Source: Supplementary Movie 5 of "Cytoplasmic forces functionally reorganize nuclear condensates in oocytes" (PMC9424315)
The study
The authors film growing mouse oocytes, arrested in prophase I and kept at 37 °C, to test whether forces made by the cytoskeleton in the cytoplasm affect liquid-like condensates inside the nucleus.

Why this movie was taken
It follows nuclear speckles, one type of condensate, on a longer timescale than the paper's fast stream-mode movies. Oocytes were microinjected with RNA encoding SRSF2-GFP, a nuclear speckle marker; it labels speckle droplets and, more weakly, a dissolved pool throughout the nucleoplasm. Left panel: nucleus of a "Trans" oocyte (late-antral follicle, chromatin in transition). Right panel: nucleus of an "SN" oocyte (fully grown, chromatin surrounding the nucleolus). The matching figure describes these as Control cells; no drug is mentioned. The display appears to be inverted greyscale, so darker means more SRSF2-GFP. Each frame is a 50 µm z-projection, so droplets at different depths can overlap. Clock in hh:mm, 00:00 to 01:10, 8 frames (about 10 min apart if evenly spaced). Scale bar 5 µm.

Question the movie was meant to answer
What happens to the position, number and size of the speckle droplets over about an hour in each of the two stages?

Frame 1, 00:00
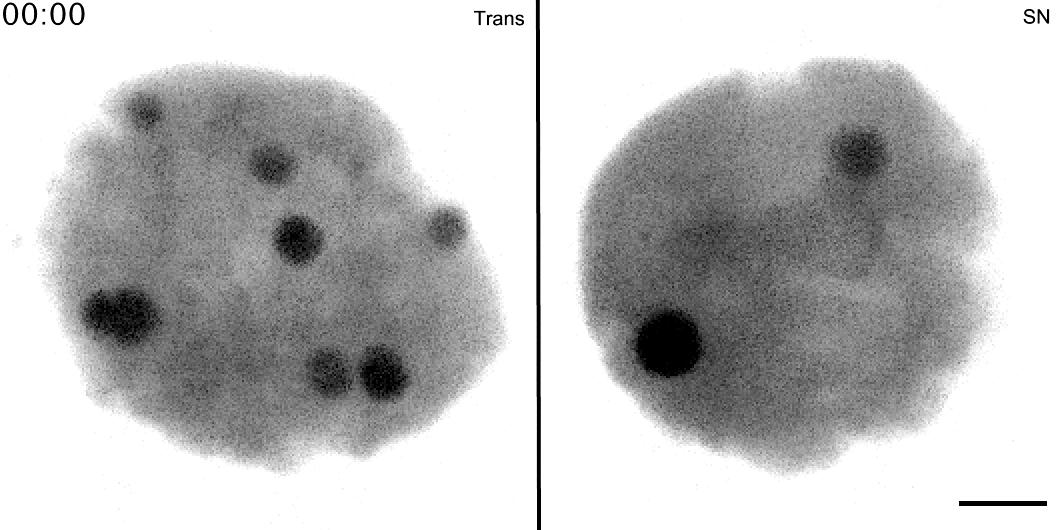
The nucleus of a prophase-arrested oocyte stores splicing factors in nuclear speckles, liquid-like droplets of RNA and protein that exchange molecules with the surrounding nucleoplasm. SRSF2-GFP reports both pools here, concentrated in droplets and dilute throughout the nucleus. As an oocyte finishes growing, its chromatin gathers around the nucleolus and transcription shuts down; in many cell types, low transcription makes speckles rounder and larger. Outside the nucleus, the actin and microtubule cytoskeleton stirs the cytoplasm and can push on the nuclear envelope. The experiment asks whether that agitation reaches the droplets, moving them and bringing them together to fuse.

The two stages start out differently. The Trans nucleus divides its speckle material among about seven bodies up to roughly 3 µm wide, one of them a doublet near the nuclear edge that could be two droplets touching, fusing or merely overlapping in depth. The SN nucleus holds just two obvious droplets, the larger nearly 4 µm across and strikingly round, as expected if surface tension shapes it. This fits coarsening during growth, though two different oocytes cannot prove it. Both nuclei have indented outlines, compatible with cytoplasmic forces deforming the envelope, but one frame cannot show movement.

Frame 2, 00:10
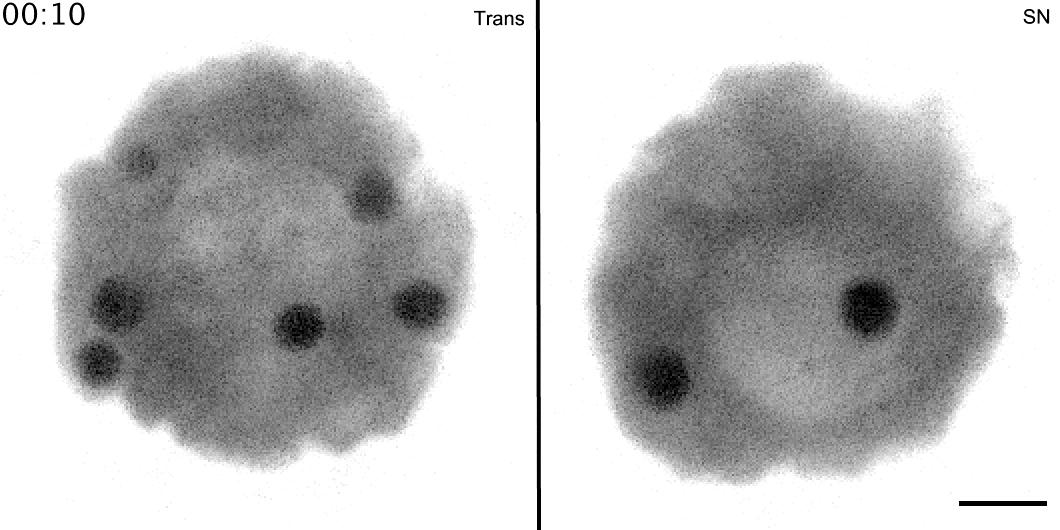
The speckles are mobile on this timescale: in both nuclei the droplets take up new positions within ten minutes, with shifts of several micrometres, while the nuclear outlines change their bumps and notches. Changing contours fit a soft envelope being pushed from outside, but whole-nucleus rotation could also carry droplets around, and ten-minute gaps prevent secure tracking.

The Trans nucleus now shows six separate droplets. Where the doublet sat, two droplets now lie a little over 3 µm apart; if they are the same pair, they were overlapping or touching, not fusing, and the starting count was eight. Fusion among the smaller droplets could explain the drop to six. However, none of the six is wider than the largest before, and their summed volume, estimated from diameters, is about a fifth lower, so one or two droplets may simply be hidden in depth. No merger was caught.

The SN nucleus still has two droplets, but the nearly 4 µm one is gone from view: the pair now measures roughly 3 µm each. Droplet overlap, brightness saturation or real loss of material could explain this. A pale round region, probably the nucleolus excluding SRSF2-GFP, is now clear, with one droplet beside or over its edge.

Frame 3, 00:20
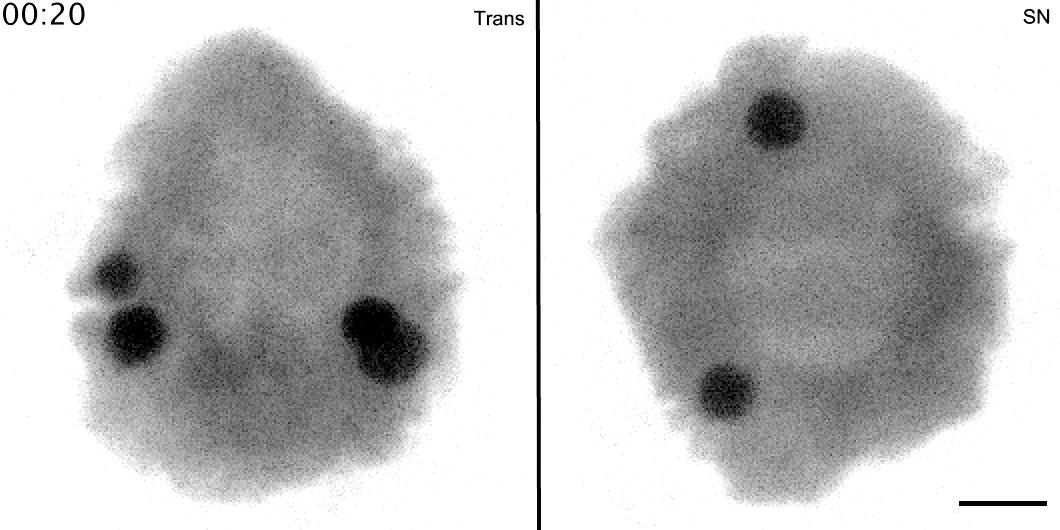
The Trans nucleus now holds its speckle material in fewer, larger bodies, as expected if droplets have collided and fused. Six droplets have become four, the largest nearly 4 µm across, and the faint small one is no longer visible. Rough summed volume from diameters did not fall with the count. It rose by about a third, back to near its level at 00:00, so dissolution is unlikely, and part of the material was probably hidden or undersized at 00:10. No fusion was caught. Two of the four form a doublet with a notched outline. Liquid droplets usually round up soon after fusing, so this may be contact, early fusion or overlap in depth.

The SN nucleus keeps two round droplets of about 3 µm, now roughly 16 µm apart instead of 12. With only two, encounters should be rarer, so movement need not bring fusion.

Both envelopes have changed shape strongly: the Trans nucleus is drawn to a point, with a sharp indentation beside the two droplets that do not overlap. Outside forces probably deform the envelope, but this does not show that they drive the droplets.

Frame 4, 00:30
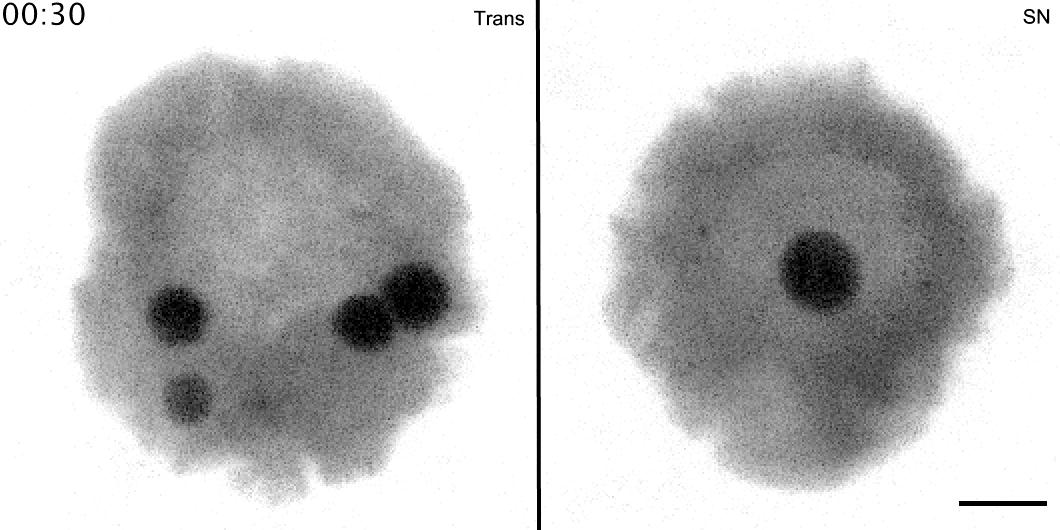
The SN nucleus has probably merged its two speckles: one body about 4.5 µm across has replaced two of a little over 3 µm. Two such droplets stacked in depth would stay no wider than about 3.4 µm on their short axis, yet this body is broad in every direction and only slightly oval, as a nearly relaxed fused droplet would be. The expected fused diameter is about 4.1 µm, so the match is rough; apparent sizes have also varied before, and the meeting itself fell between frames. The speckle projects over the pale nucleolus, so it probably lies above or below it. My earlier suggestion that encounters here would be rare now looks too cautious.

The Trans nucleus still has four speckles. Its right-hand pair has reoriented, with centres now about 3.2 µm apart instead of 2, so those droplets were overlapping or touching, not fusing. The smallest, on the other side, has apparently moved past its neighbour. The envelope has lost its point and deep notch, so that deformation was reversible within ten minutes, fitting fluctuating forces from the cytoplasm.

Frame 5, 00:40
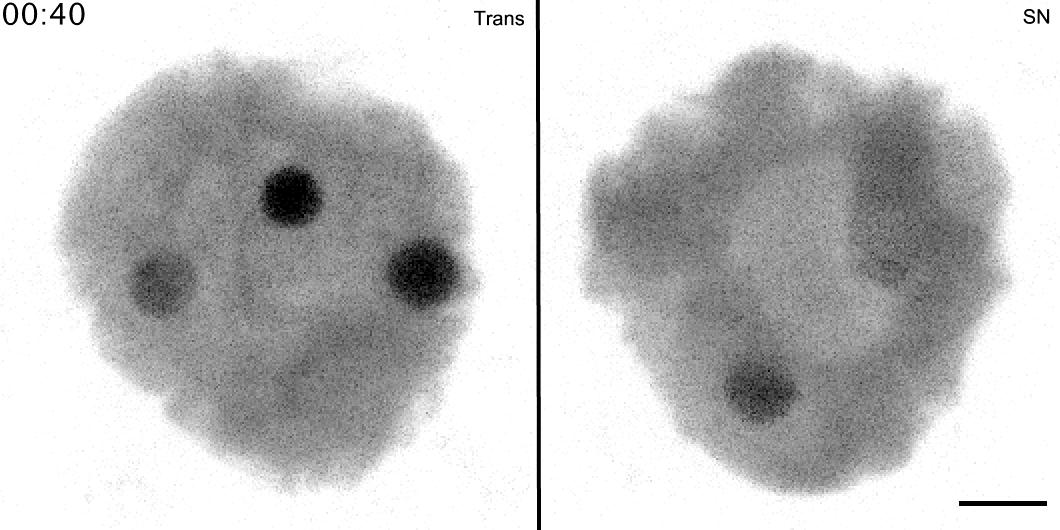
The Trans nucleus has probably fused another pair of speckles, taking four droplets to three. The two on the side opposite the touching pair, about 3.2 and 2.8 µm wide, would make one of roughly 3.8 µm, and a single, paler droplet of about 3.8 µm now lies near their old position. Summed volume is nearly unchanged, so dissolution is less likely, though overlap in depth and uncertain identities remain. Touching does not guarantee fusion: the other pair has apparently separated, with one droplet staying by the envelope and the other now nearly 9 µm away.

The SN nucleus still has one obvious speckle, displaced almost 8 µm from over the nucleolus to beside it. Its persistence as a single body for a second time point supports the merger. Its size does not test it finely: at about 3.7 µm and slightly oval, it now falls below the roughly 4 µm predicted, about as far as the previous 4.5 µm lay above. A faint patch by the nucleolus could also be a second droplet. The speckle's paler signal may reflect depth rather than lost SRSF2-GFP. The SN envelope has become strongly lobed, so deformation continues alongside droplet movement, without proving it is the cause.

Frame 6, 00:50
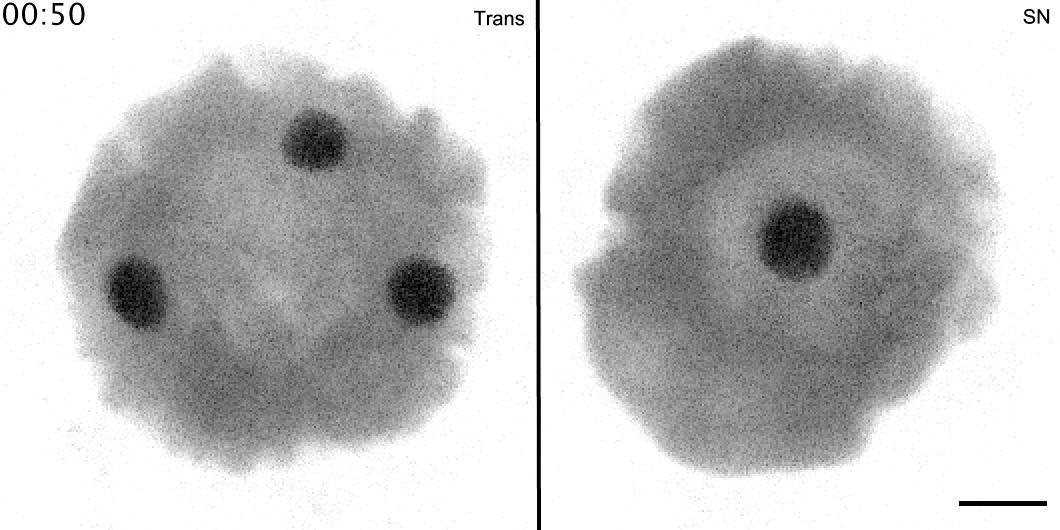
The speckles kept moving without another merger in the Trans nucleus, so mobility alone does not guarantee fusion. Its three droplets persist at about 3.5 to 3.7 µm, but one has moved about 3.5 µm toward the envelope while the others shifted only 1 to 1.5 µm, widening every spacing. Sliding or turning of the whole nucleus within the image plane cannot explain that, although rotation in depth could contribute. The formerly pale droplet now matches its neighbours, so its earlier faintness was probably optical. It is also clearly oval, about 4 by 3 µm, although the count has not changed. That could come from deformation or motion during the z-scan, so an oval outline alone is not a sign of fusion.

The SN nucleus still has one obvious speckle, now projecting over the nucleolus again, almost 9 µm from its last position, while the nucleolus shifted far less. The faint patch has gone; it was probably not a stable second droplet, though hiding or late fusion remains possible. The speckle measures about 4.1 by 4.4 µm, within the earlier variation, so growth is unproven. Both envelopes have reshaped again, consistent with continued agitation.

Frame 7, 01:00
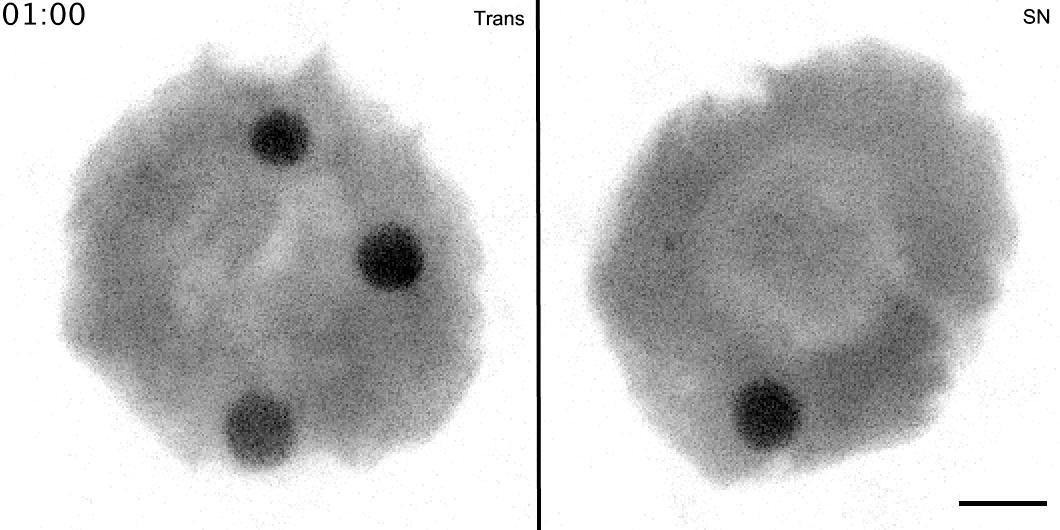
The speckles keep travelling without changing number, so the last ten minutes brought movement but no visible fusion. The Trans droplets can be matched in two ways. With the shortest paths, all three turned the same way around the centre, two by about 10 to 15 degrees and the third by about 70 degrees (some 10 µm) to the far edge, which would need partly independent movement or rotation in depth. Alternatively, the whole nucleus turned by almost 90 degrees the other way, carrying all three 8 to 12 µm. That leaves mismatches of only about 2 µm and fits the similar droplet sizes at least as well. Ten-minute gaps cannot separate these. The droplet at the far edge looks paler and slightly broader, probably because of its depth.

The SN speckle moved about 10 µm, from over the nucleolus to near the envelope, while the nucleolus stayed nearly central, so this shift is not just the nucleus sliding. It now measures about 3.8 µm and is round. It has looked larger both times it overlay the nucleolus, so it may be flattened there, or differently focused; real shrinkage is unproven. A tiny focus, far smaller than the speckle, lies beside the nucleolus, like a similar one at 00:30, and may be a small condensate. A diffuse patch beside the nucleolus lacks a droplet's edge. Both envelopes reshaped again.

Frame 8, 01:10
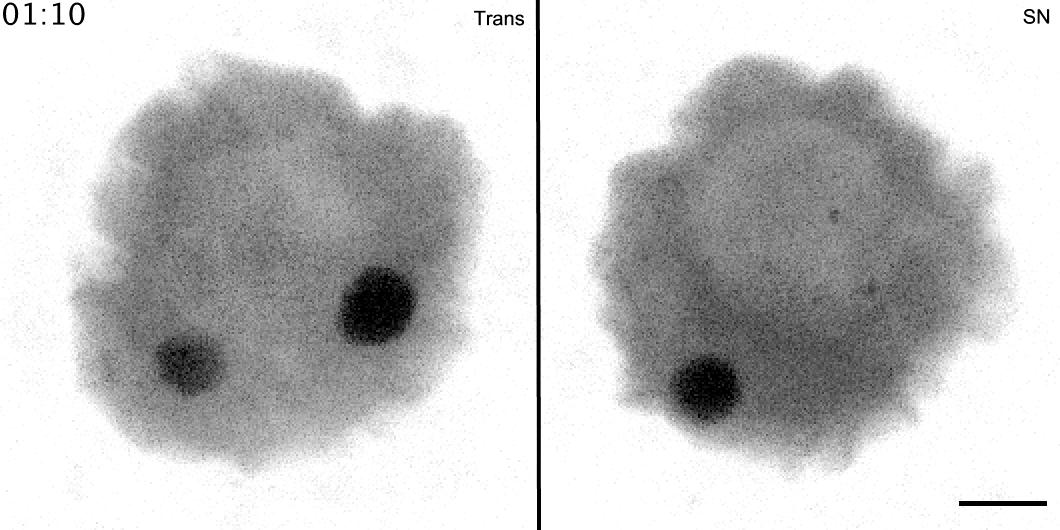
The Trans nucleus has probably fused two more speckles, going from three droplets to two. The pair toward the top and right, about 3.2 and 3.7 µm wide, should make one droplet of about 4.4 µm, and a body averaging about 4.3 µm now lies near the right-hand one's place. The size match favours fusion; its short axis exceeds the wider parent only slightly, so overlap in depth is not fully excluded. It is slightly oval, but in the companion fast movie of an SN nucleus a fused droplet became round in about 6 seconds, so catching it still rounding up is unlikely and deformation or motion during the z-scan is as plausible. The paler speckle, apparently the same one as before, has moved about 5.5 µm without meeting it.

The SN speckle shifted less, almost 4 µm along the periphery, and stays round at about 3.7 µm, little changed in ten minutes. Two tiny foci, one over and one beside the nucleolus, may be small condensates like the single ones seen beside it at 00:30 and 01:00.

Both envelopes are newly scalloped. Over 70 minutes, speckles fell from about eight to two in Trans and from two to one in SN, consistent with collision and coalescence. Without a cytoskeletal perturbation, this movie cannot show what drives it.

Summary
In the prophase-arrested oocyte nucleus, splicing factors are held in nuclear speckles, liquid-like droplets that exchange with a dissolved pool. SRSF2-GFP reports both. Over 70 minutes the speckles travelled micrometres between frames and became fewer and, in Trans, larger, as expected if droplets collide, fuse and round up under surface tension. The Trans nucleus went from about eight droplets in seven visible bodies (00:00) to six (00:10), four (00:20), three (00:40) and two (01:10). Summed droplet volume, estimated from diameters, varied by about 20% from frame to frame but showed no steady fall as the count dropped, so coalescence explains this better than dissolution. The first step, eight to six, is the least secure, because droplets may have been hidden in depth. The SN nucleus probably merged its two speckles between 00:20 and 00:30. The survivor kept moving, crossing over the nucleolus at 00:50 and ending near the envelope at 01:10. Both envelopes reshaped continually, including a pointed Trans outline at 00:20 that was gone by 00:30. This fits cytoplasmic forces pushing on a soft envelope, but with no cytoskeletal perturbation here, the movie does not show that those forces drive the droplets.

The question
The movie answers this partly. Position changes clearly in both stages: the SN speckle moved almost 9 µm from 00:40 to 00:50 while the nucleolus shifted far less, and every Trans spacing widened over the same interval, so in-plane nuclear movement alone is not enough there. From 00:50 to 01:00, however, a near-90-degree turn of the whole Trans nucleus would fit its droplets about as well as separate movements. Number falls from about eight to two in Trans and from two to one in SN. Trans droplets grow from at most about 3 µm to about 3.5 and 4.3 µm. SN starts with one droplet already near 4 µm and ends with one of similar size, so its growth is unclear. Fusion is inferred: in the companion fast movie of an SN nucleus a fused droplet rounds up in about 6 seconds, so ten-minute gaps hid every merger. Projection hides depth, and there is one nucleus per stage.

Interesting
First, the single SN speckle looked broadest whenever it overlay the nucleolus (about 4.5 µm at 00:30, 4.2 µm at 00:50) and about 3.7 to 3.8 µm elsewhere. It may be squeezed between nucleolus and envelope, or simply focused differently. Against squeezing, one of the two earlier SN droplets lay over the nucleolus edge at 00:10 without looking broader than its partner. Confidence is low. Fast three-dimensional imaging with a nucleolar and an envelope marker would measure its true shape and volume.

Second, tiny foci recur in the SN nucleus, one beside the nucleolus at 00:30 and again at 01:00, then two over and beside it at 01:10. They could be small SRSF2 condensates, either newly formed or persistent and only sometimes in view. They stand out from the surrounding texture, but whether they are the same objects is unknown. Finer time sampling and a second speckle protein would test this.

Third, the envelope forms lobes and scallops that rearrange within ten minutes, suggesting a compliant lamina or slack membrane. I am confident of the reshaping, less so of the cause. Stiffening the envelope through extra lamin A, while tracking droplets and cytoplasmic actin, could show whether compliance affects how force reaches the nuclear interior.

